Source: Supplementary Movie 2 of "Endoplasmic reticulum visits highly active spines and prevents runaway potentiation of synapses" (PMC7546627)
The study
The authors image the endoplasmic reticulum (ER) in dendritic spines of CA1 pyramidal neurons in organotypic slice cultures of rat hippocampus, and ask what governs its presence in spines and what it does for synapses.

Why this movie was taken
It belongs to the experiments in which spines are stimulated directly, bypassing the presynaptic terminal, by two-photon uncaging of MNI-glutamate (60 laser pulses of 1 ms at 1 Hz, 720 nm, aimed at the spine edge furthest from the dendrite). The saline has no Mg2+ and contains TTX, D-serine and 3 mM Ca2+. Two-photon time lapse of a short stretch of dendrite, same field in both panels. Left: ER-EGFP, labelling the ER. Right: tdimer2, a red filler of the cytoplasm, used to follow spine volume. Both are shown in grey with dark meaning more signal. Imaging ran before and up to 100 min after uncaging; this movie's frame interval, uncaging time, stimulated spine and scale are not given here.

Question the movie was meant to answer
Do spine volume and the ER signal in spines change after glutamate uncaging, and if so, in which spines and when?

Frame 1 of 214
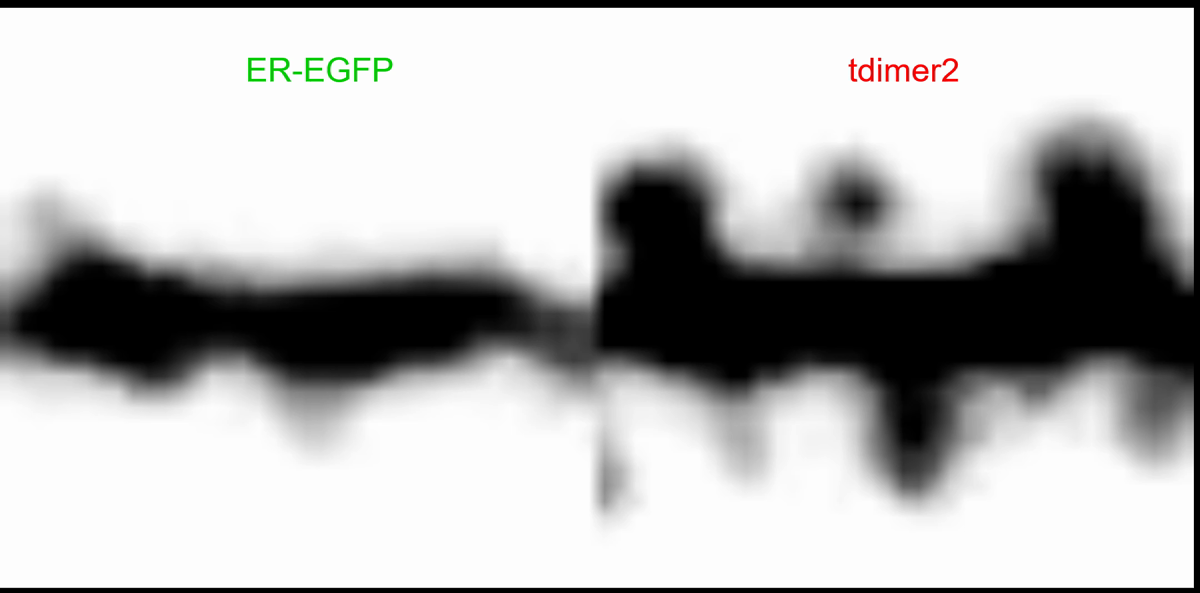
This stretch of CA1 dendrite carries several spines, small protrusions that usually each host an excitatory synapse. The tdimer2 fills their cytoplasm: two large spines stand at either end of one side of the shaft, with a small head between them whose neck is barely resolved, and a prominent spine and several fainter ones project from the opposite side.

The ER runs through the shaft as a continuous calcium-storing network, but it enters only some spines. ER-EGFP fades toward one end of the shaft, and weak signal extends into the large spine at the other end and into the base of the prominent spine opposite. The small head and the other large spine show no clear ER, so spine size alone does not predict its presence here. Because the shaft is displayed near saturation, faint signal at spine bases could partly be blur from the shaft.

Uncaged glutamate should open NMDA receptors on one spine: Mg2+ block is absent, D-serine supplies co-agonist, and TTX silences action potentials. In other work, the resulting calcium entry drives actin-based spine enlargement, and ER can be drawn in by myosin V motors. The experiment asks whether either happens here. This is probably the baseline state, though one frame cannot establish stability or identify the target.

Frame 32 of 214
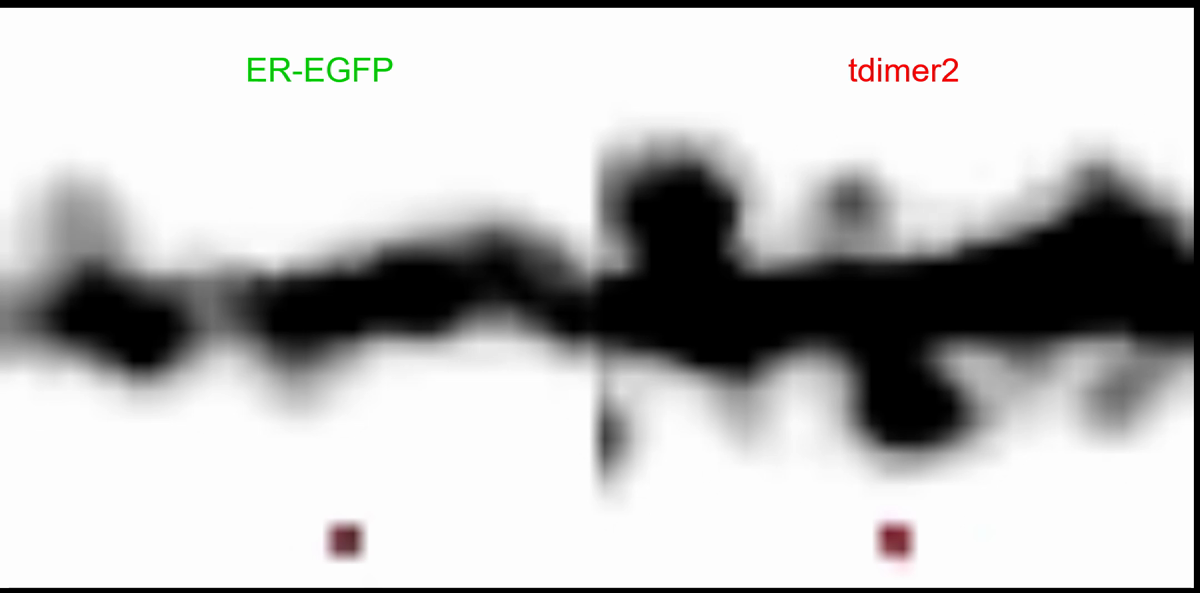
The experiment has now probably singled out its target: a marker has appeared off the tip of the prominent spine. It lies more than half a head's width beyond the membrane and sits differently along the dendrite in the two panels, so it probably flags the target and the uncaging period rather than the exact spot. That spine has changed from a tapered projection into a broader, rounder head in tdimer2. Calcium-driven actin remodelling could explain this, but the unstimulated spines also changed, so spontaneous motility or a shift in focus or tilt is equally possible, and the widening may have preceded uncaging. The target's ER-EGFP remains a faint stub at its base, so ER has not clearly entered with the added cytoplasm.

Elsewhere, ER signal reaches further into the large spine that already held some, while the opposite large spine has become shorter and more pointed. Shaft ER has also redistributed, thinning near the ER-containing spine and strengthening toward the other end. ER was therefore probably remodelling without direct stimulation, which any later entry into the target must be judged against.

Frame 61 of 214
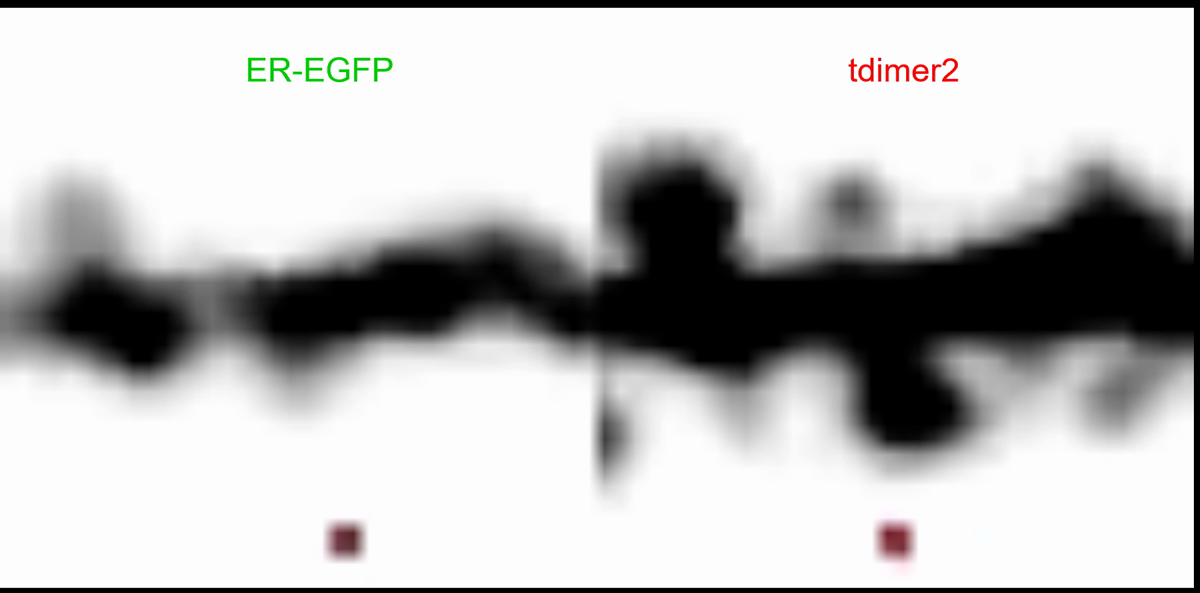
Neither the spines nor the ER visibly changed over this interval. The prominent spine keeps the same broad tdimer2-filled head and the same faint ER-EGFP stub at its base, and the unstimulated spines and shaft ER also keep their outlines. The match is so exact, down to the faint blur, that the movie is almost certainly still showing one recorded time point. This is therefore not evidence that the spine resists stimulation, or that its ER stays still during the glutamate pulses.

If the marker denotes uncaging, NMDA receptor calcium entry could be under way, but neither label reports calcium. The prominent spine remains only the likely target, and this image is best used as the reference for later swelling or ER entry: its head is already broader than at the first time point, so comparing with the first image alone would overstate what the stimulus adds.

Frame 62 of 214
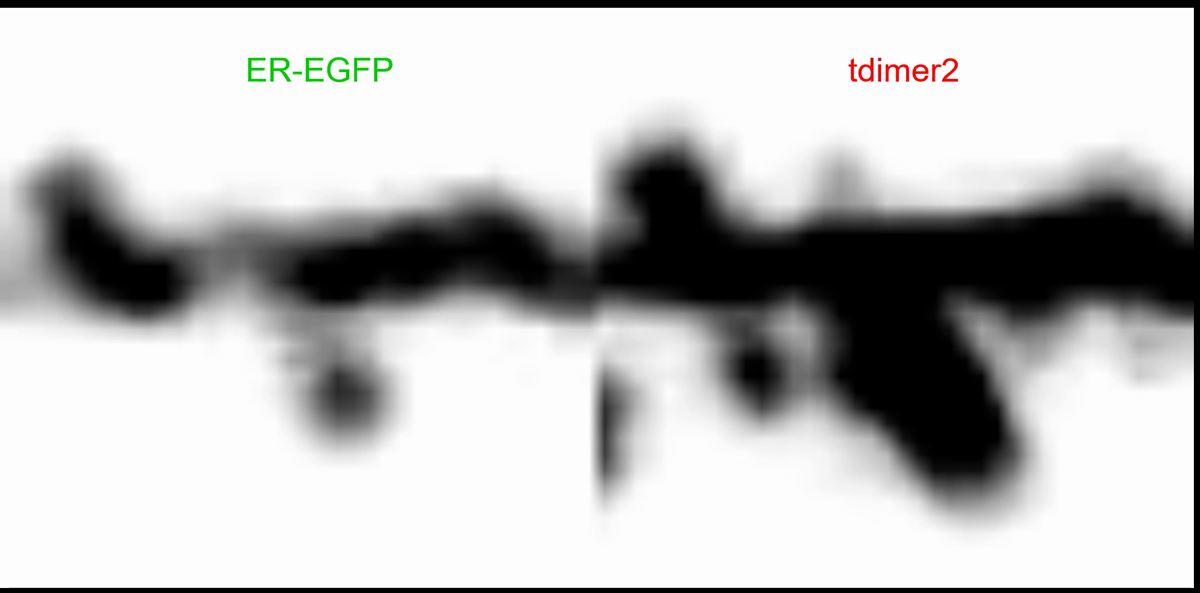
The prominent spine has enlarged strongly and now contains ER, the response expected if it was the stimulated one. With the marker gone, its tdimer2-filled head is nearly twice as long and covers two to three times the area. NMDA receptor calcium entry probably drove actin assembly that pushed the membrane outward; in other work, sixty 1 Hz uncaging pulses without Mg2+ likewise enlarge spines (PMC6763442).

In place of the faint basal stub, ER-EGFP forms a distinct spot inside the head, short of its tip, joined to the shaft by a weak strand. This suggests a tubule extended from shaft ER, perhaps pulled along actin by myosin V. Swelling and ER entry appear together after the held image, so their order and speed are unresolved.

The target is not the only spine to change. A small spine beside it, barely visible before, now has a well-filled tdimer2 head but no ER in it. It may have grown, perhaps through spread of glutamate or signalling, or tilt may have brought it into view, since the small head opposite fades. The large ER-containing spine gains ER although its head is slimmer. Tilt or focus hardly explains the target's combined change.

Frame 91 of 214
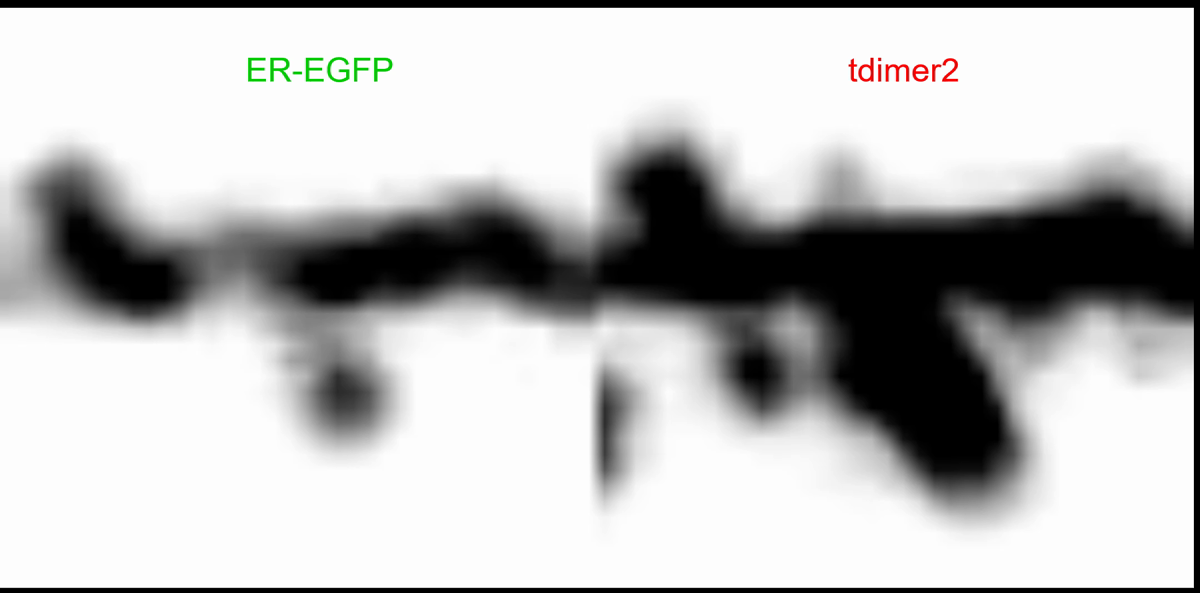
The target spine stays enlarged with ER in its head, but this is almost certainly the same recorded moment still on display. The swollen tdimer2-filled head, the ER-EGFP spot within it, the weak strand to the shaft and every unstimulated spine match down to the blur, whereas living spines and ER would show at least small fluctuations. The match therefore does not show that the swelling has lasted or that the ER has become anchored there.

The movie evidently shows each time point for about thirty frames. Swelling and ER entry may then have developed over a long unseen gap between two acquisitions, rather than abruptly. The next time point should show whether the spine keeps its added volume, as in lasting structural plasticity, and whether the ER stays or withdraws independently of it.

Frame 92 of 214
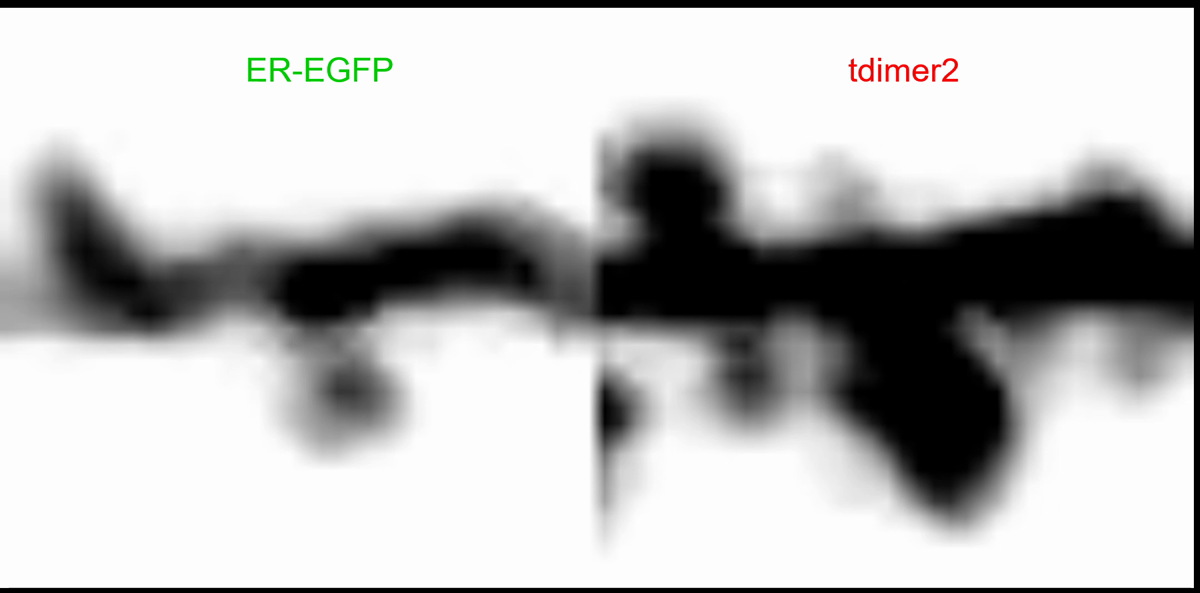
The target spine has kept both its added volume and its ER into a new time point. Its tdimer2-filled head is still far larger than before the marker, though the tip is now more tapered, so the swelling was not a momentary response. In other work, persistent enlargement depends on stabilised actin, but without a known interval this cannot yet be called lasting plasticity.

ER-EGFP inside the head has spread from a compact spot into a broader, slightly paler patch, and shaft ER bulges toward the spine base with only a faint gap between. The ER is probably still connected through a thin tubule and rearranging within the head.

The large unstimulated spine behaves differently: its ER signal thins and fades, as does the ER in the shaft beneath it, while its tdimer2 head stays large and rounder. ER content there is therefore shifting without matching volume loss. The small spine beside the target also pales in tdimer2, so focus or tilt may contribute to these modest changes.

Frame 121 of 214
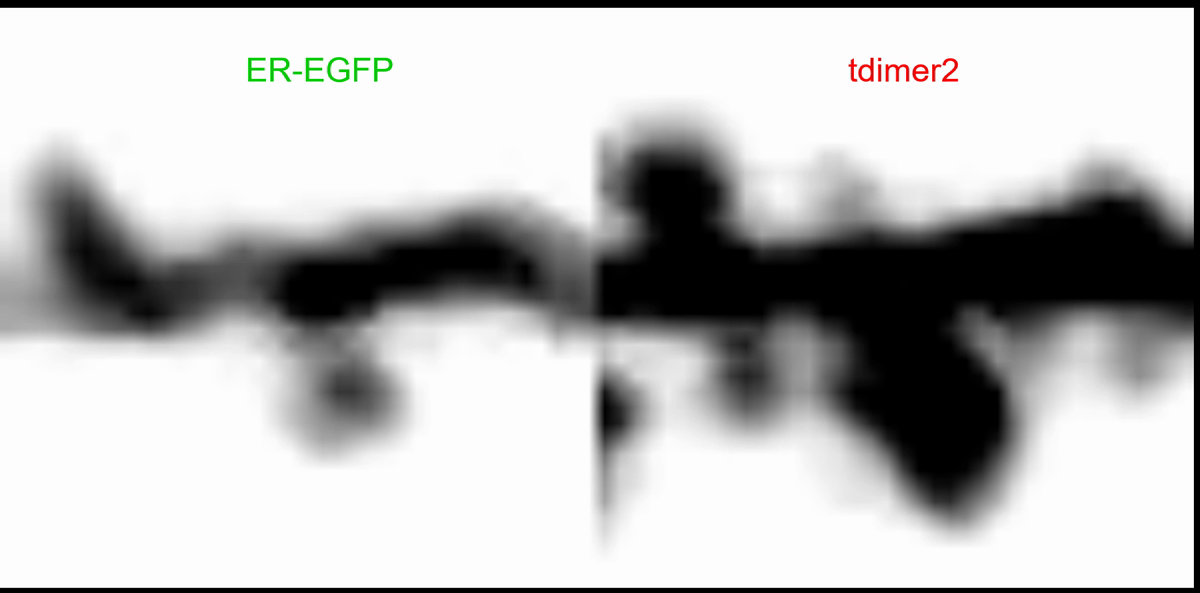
The dendrite shows no new biology over this interval: the target spine keeps the same swollen, tapered tdimer2-filled head, and its ER-EGFP patch, the shaft ER and the unstimulated spines all match the previous view down to the blur. This is almost certainly the same recorded time point still on display, so it says nothing further about how long the swelling or the ER lasts.

What this time point does show is selective ER content. The ER lies in the half of the target head nearer the dendrite and leaves the tip clear, while the small spines beside and opposite it have no distinct ER, so ER has not spread into spines generally. In other work, spine ER can supply or buffer calcium, but neither label reports whether it does so here. Because the target's tdimer2 signal is saturated, only its outline can reveal volume change, and a modest shrinkage could be missed.

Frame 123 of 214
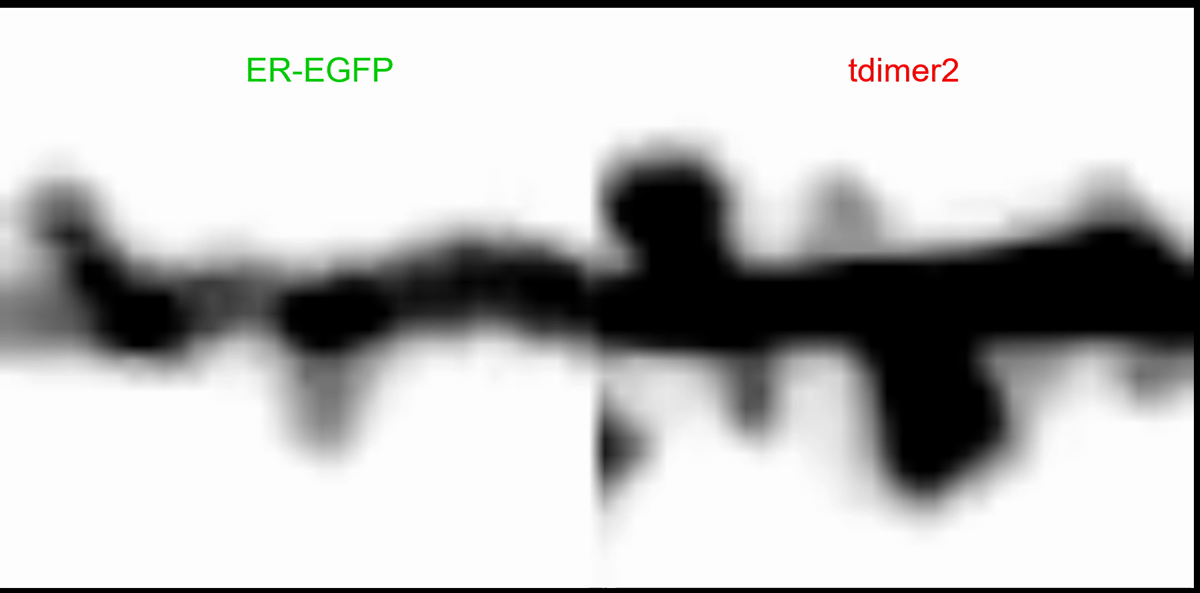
The target spine has given back part of its added volume, and the ER within it has thinned but not left. Its tdimer2-filled head is clearly shorter and narrower than at the last time point, as expected if some newly assembled actin is disassembling; in other work, spine swelling often peaks early and then settles. Saturation cannot explain an inward-moving outline, though the small neighbouring spine also narrows, so focus or tilt may contribute.

In place of the rounded ER-EGFP patch, a paler, tapering tongue runs from the shaft ER into the head. The bulky ER has probably withdrawn or spread into a thinner tubule, still joined to the shaft. ER content and volume have therefore fallen together here, without showing which leads.

The large unstimulated spine keeps its ER, now with a rounded tip, and the shaft ER strengthens at its base and toward the other end of the dendrite. This remodelling continues away from the target, so the target's ER loss is not a general loss of ER signal.

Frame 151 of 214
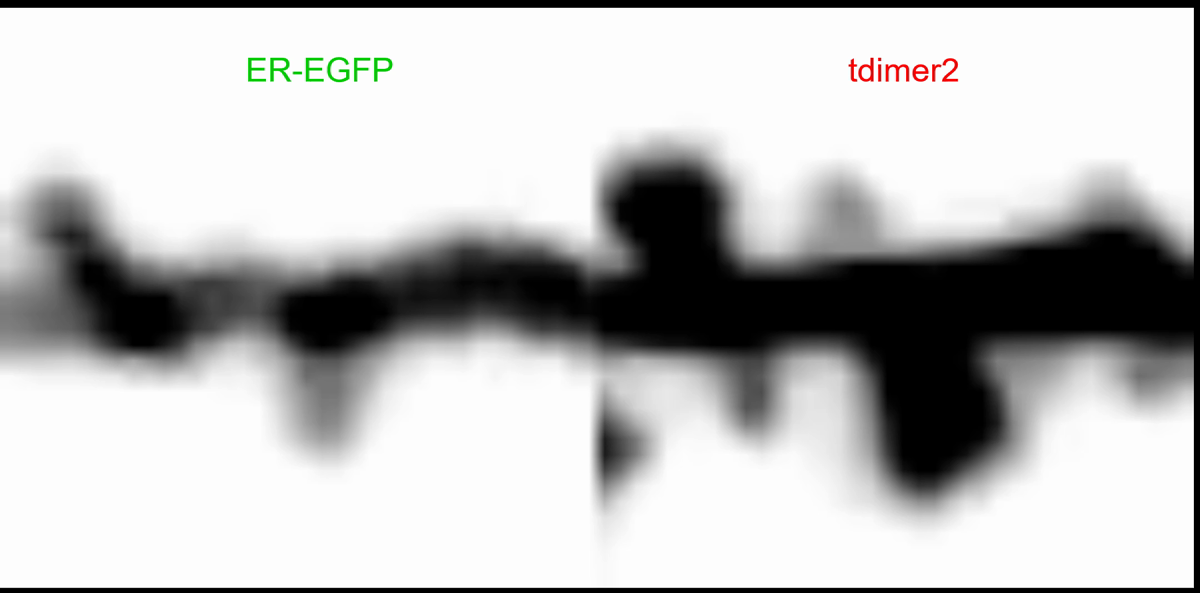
The target spine shows no new change: its partly shrunken tdimer2-filled head, the pale ER-EGFP tongue and the unstimulated spines all match the previous view down to the blur. This is almost certainly the same time point still on display, so it cannot show whether the spine has settled at this size or whether its ER has stabilised.

What this time point does show is that the ER still reaches most of the way along the target spine, as a narrow process continuous with dense shaft ER at its base. It does not fill the broad lateral bulge of the head, so the ER is not simply spreading through all the available cytoplasm. It is probably a tubule or small cluster guided by actin, too fine to resolve here. Partial loss of volume has therefore not expelled the ER, and the next time point must show whether it remains as the spine settles.

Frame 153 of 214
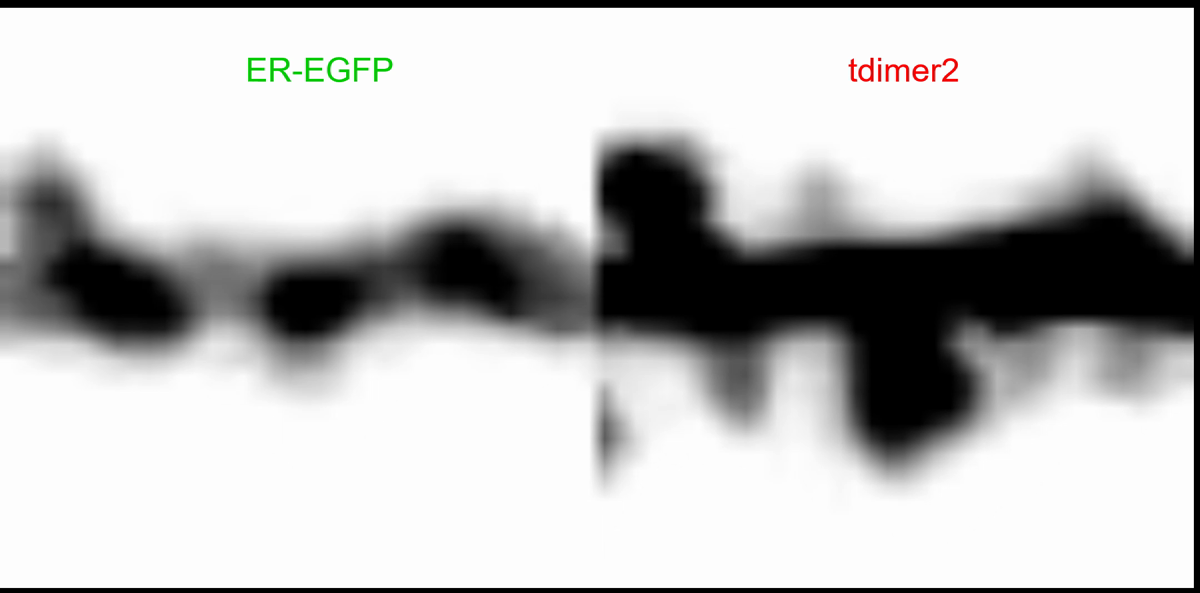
The ER has largely withdrawn from the target spine, while the spine keeps most of the volume it had at the last time point. The ER-EGFP tongue that ran well into the head is now a short, pale stub at the base, much like the one before the marker, and blur from the dense shaft ER may contribute to it. The tdimer2-filled head is only slightly shorter, with a sharper notch on one side of its base. ER loss and shrinkage, which fell together earlier, have therefore separated: an enlarged head is not enough to hold ER. The tubule probably lost its actin-based pull or anchoring and retracted into the shaft; a fine remnant could go undetected.

Shaft ER has gathered into three dense clumps with paler stretches between. The large unstimulated spine keeps its ER, which is somewhat denser in the head than before, so the target's loss is not a general loss of spine ER. Focus or tilt may still contribute, but two neighbouring small spines become clearer in tdimer2, which argues against simple dimming.

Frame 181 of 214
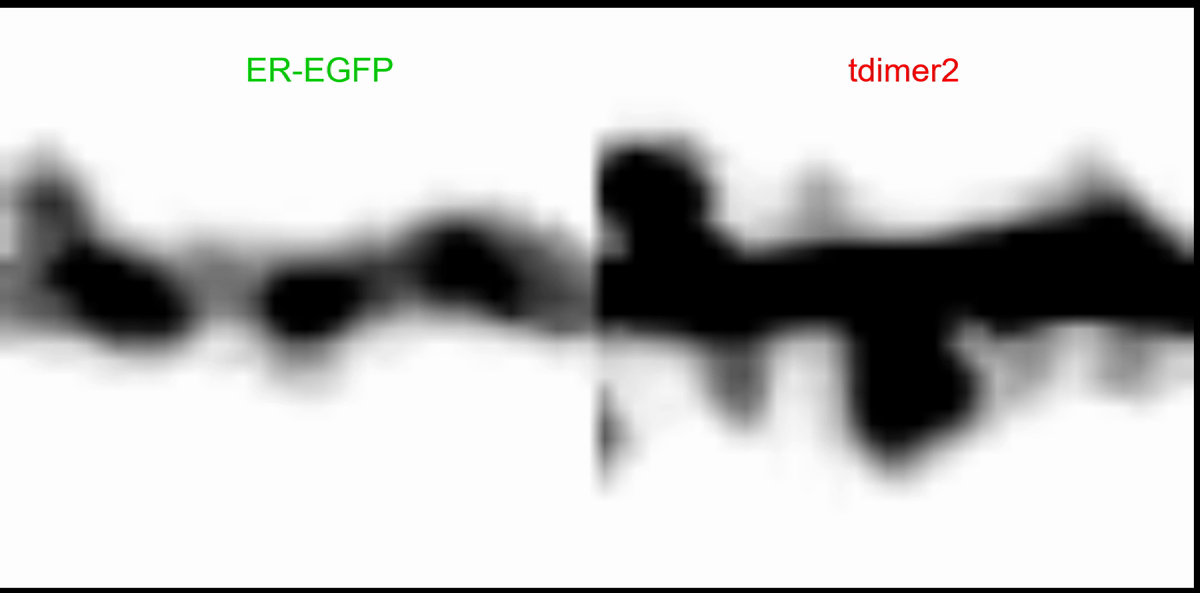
The dendrite shows no new change: the target spine keeps its enlarged tdimer2-filled head and short basal ER-EGFP stub, and the shaft ER and unstimulated spines match the previous view down to the blur. This is almost certainly the same time point still on display, so it cannot show whether the ER stays out or the remaining volume persists.

What this time point does show is that the target head did not lose its ER for want of ER nearby. One of the three dense shaft clumps lies directly at its base, and the other two lie near the bases of the large spines at either end. Only one of those end spines holds distinct ER, so a local supply does not ensure entry. Control probably lies at the neck or within the head, through actin tracks, motor pull or anchoring, none of which is labelled here.

